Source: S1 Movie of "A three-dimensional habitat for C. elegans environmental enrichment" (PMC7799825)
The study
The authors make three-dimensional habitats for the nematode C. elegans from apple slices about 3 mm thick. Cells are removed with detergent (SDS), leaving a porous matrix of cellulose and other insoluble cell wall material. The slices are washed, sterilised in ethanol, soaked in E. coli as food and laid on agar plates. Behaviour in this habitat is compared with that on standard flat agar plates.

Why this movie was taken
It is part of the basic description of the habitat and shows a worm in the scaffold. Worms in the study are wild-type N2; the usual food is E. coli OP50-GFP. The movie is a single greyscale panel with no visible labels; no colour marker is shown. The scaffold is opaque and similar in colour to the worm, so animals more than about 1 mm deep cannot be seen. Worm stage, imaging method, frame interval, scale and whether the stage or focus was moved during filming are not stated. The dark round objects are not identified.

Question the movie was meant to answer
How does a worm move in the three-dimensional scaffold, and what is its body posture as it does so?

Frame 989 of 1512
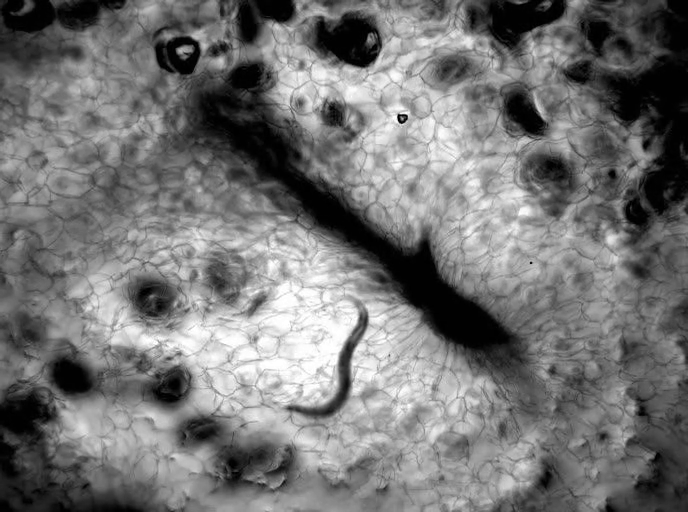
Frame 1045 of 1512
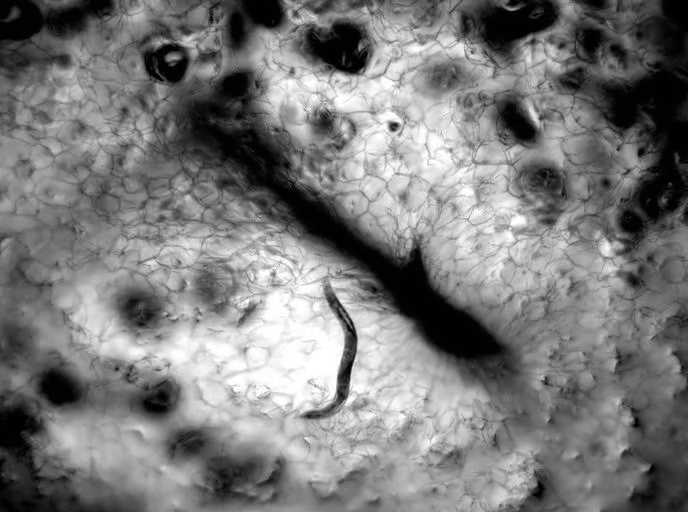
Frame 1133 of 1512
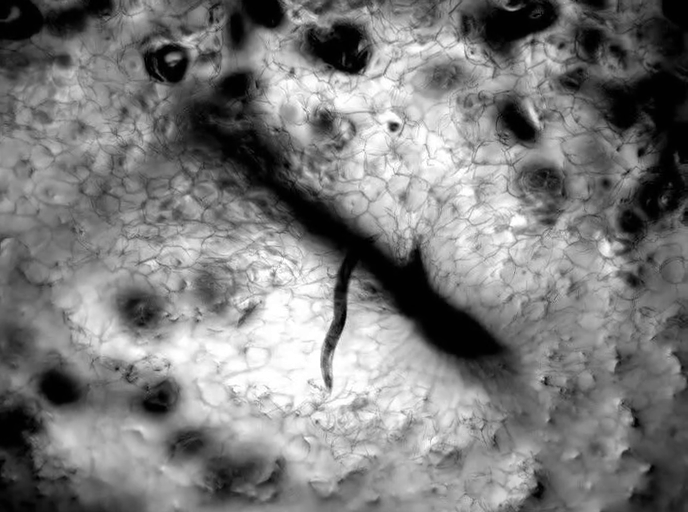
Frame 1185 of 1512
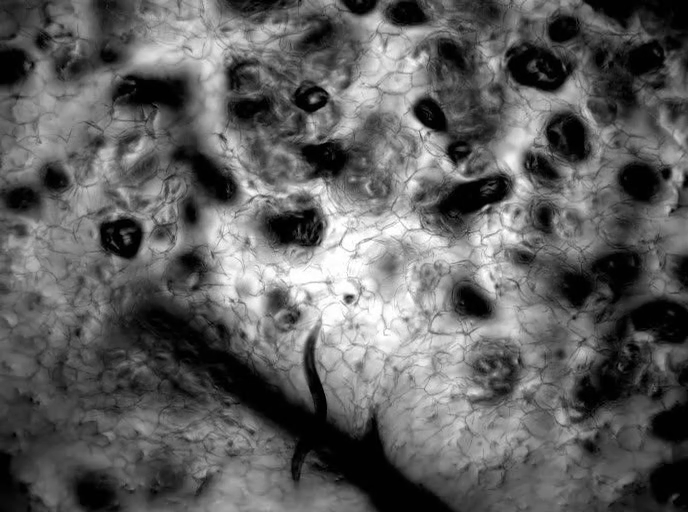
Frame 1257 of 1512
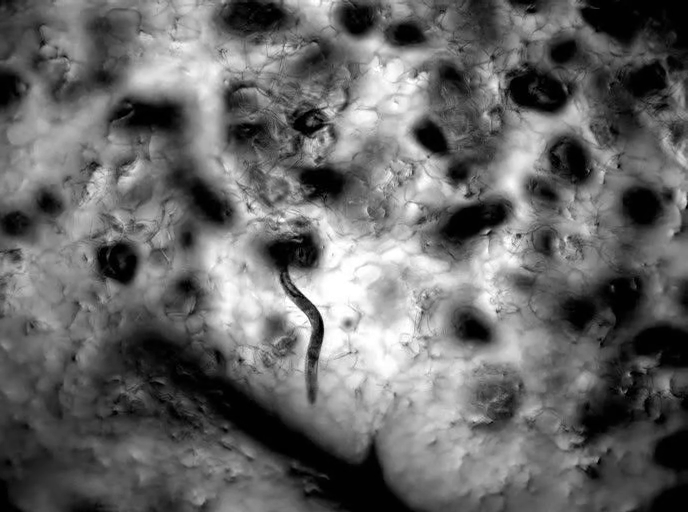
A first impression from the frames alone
Worm advances while its visible body is almost straight. The movie shows a curved worm at 1075, an almost straight trunk at 1118 with the head hidden at the strand, and a shallow S again at 1133. The notes measured tail advance of about a tenth of a body length during the straight phase. Crawling by planar waves needs visible curvature for thrust, so a straight worm that still advances is unexpected. It may have rolled about its long axis, so its dorsoventral bends pointed along the viewing axis. Other explanations are very shallow waves, bending hidden at the strand, or the front pulling a relaxed trunk. This is the best hint here of bending that a top view cannot see, but it is brief and seen once.

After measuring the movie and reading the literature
Straight worm keeps advancing; partial roll possible
In one event in one worm, the visible trunk goes straight yet keeps gliding forward while markings inside the body shift sideways and then return, which may mean that the worm partly rolled, although the same worm also advanced with a nearly straight trunk at another time with little such shift.

First, what limits the claim. This is one event in one worm. Roll angle could not be measured, depth cannot be seen, and one needed test failed: at 736-763 the same worm advanced with a nearly straight trunk (0.9-1.5 px deviation, tail up to 20 px in 18 frames) while its internal marks changed little. Straight advance alone is therefore not evidence of rolling.

The observation itself holds. On flat agar a worm lies on its side and crawls by dorsoventral waves visible from above. Here, as the head passes a dark strand, those waves disappear. After registering the scaffold, trunk deviation falls from 2.8 px at 1075 to 0.27-0.52 px at 1099-1123 and returns to 1.3-1.6 px at 1129-1135. The straight trunk is straighter than any of 131 segmented frames elsewhere (minimum 0.56). Meanwhile the tail advances 22 px, about 0.12 body length, then stalls when side bends return. The reader's refuter fails.

The case for a roll rests on marks inside the body. They stay put from 1048 to 1081 (correlation with 1075 at least 0.87), fall to 0.40-0.54 in the straight phase, and recover to 0.78-0.80 at 1132-1135; both asymmetry measures also return. In the rest of the movie, 0 of 93 frame pairs 24 frames apart fell below 0.6, against 5 of 22 around the event; neighbouring pairs are not independent. Background sharpness was steady from 1081 to 1105, although it fell later.

Evidence against: the mid-trunk streak barely moved until 1096, when most bending had gone, so roll did not lead the straightening there. The hidden front, which bends beyond the strand, may have pulled a straight trunk that moved as one unit.

I put a reversible partial roll or twist at about 55%. Seen: straightness, advance, and a mark shift that reverses. Inferred: the roll. Untested: bends along the viewing axis as the source of thrust, and any role of the strand.

The paper says only that crawling was less sinusoidal; its Methods and its two main and two supplementary figures show no posture analysis. Other movies show dauers. Changes of bending plane are already known in 3D crawling (PMC3578814) and swimming (PMC6040744). What remains is one modest new case, and a hint that gut marks could flag rolls in single-view movies.

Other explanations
1. Front pulls or threads a straight trunk, without roll (about 0.25). For: trunk and tail move as one unit; head bends beyond the strand at 1117-1138; near-straight advance at 736-763 with little mark shift. Against: does not by itself explain the shift and return of marks. It may supply the thrust even if a roll occurred.
2. Trunk tilts or bends in depth, or optical shading or defocus moves the marks (about 0.12). For: tail-edge sharpness changes along the body; background sharpness falls about 20% after 1108, partly interpolation blur, and the streak becomes central only after that. Against: tail-side shift and most of the correlation loss occur by 1099-1105 at steady background focus.
3. Shallow planar wave (about 0.06). For: residual waves of 0.8-1.4 px at 1087-1096 and near-straight crawling at 736-763. Against: 0.27-0.52 px at 1099-1123 is near tracing error, and it does not explain the marks.
4. Stage motion, splice or tracing artefact (about 0.02). Registration excludes drift; two traces agree.

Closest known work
PMC3578814 (opened as passages): stereo tracking shows worms crawling in 3D with bends in various planes, and bends moving to another plane within seconds while travel direction barely changes. Same: bending plane can change while heading is kept. Differs: measured depth, another medium, no internal marks.
PMC6040744 (opened as passages): in swimming, the plane of oscillation reorients about 8.5 times more slowly than the in-plane beat. Same: roll of the bending plane. Differs: swimming, true 3D.
PMC10939432: abstract opening only, not opened.
A report on roll manoeuvres in 3D media (Bilbao and colleagues) is recalled from memory, was not found by search, and is a lead only.
Left as new: one event in apple scaffold, read from gut marks in one view.

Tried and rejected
Roll angle from unwrapping: inconsistent, not used. Cross-body edge sharpness as a depth wave: confounded by focus and stage change. Marks at 598-652: defocused. The row trace lost the faint tail after 1120; the path trace is unreliable at its strand end before about 1084, and its tail tip jumps about 12 px at 1066-1069. The control segmentation found 131 frames and missed frames 343-624, which were skipped, and those where the worm touches dark objects; one control frame (640) was mis-traced. First phase correlation failed on the library version and was rewritten. Dropped claim: that straight advance by itself implies rolling, contradicted by 736-763.

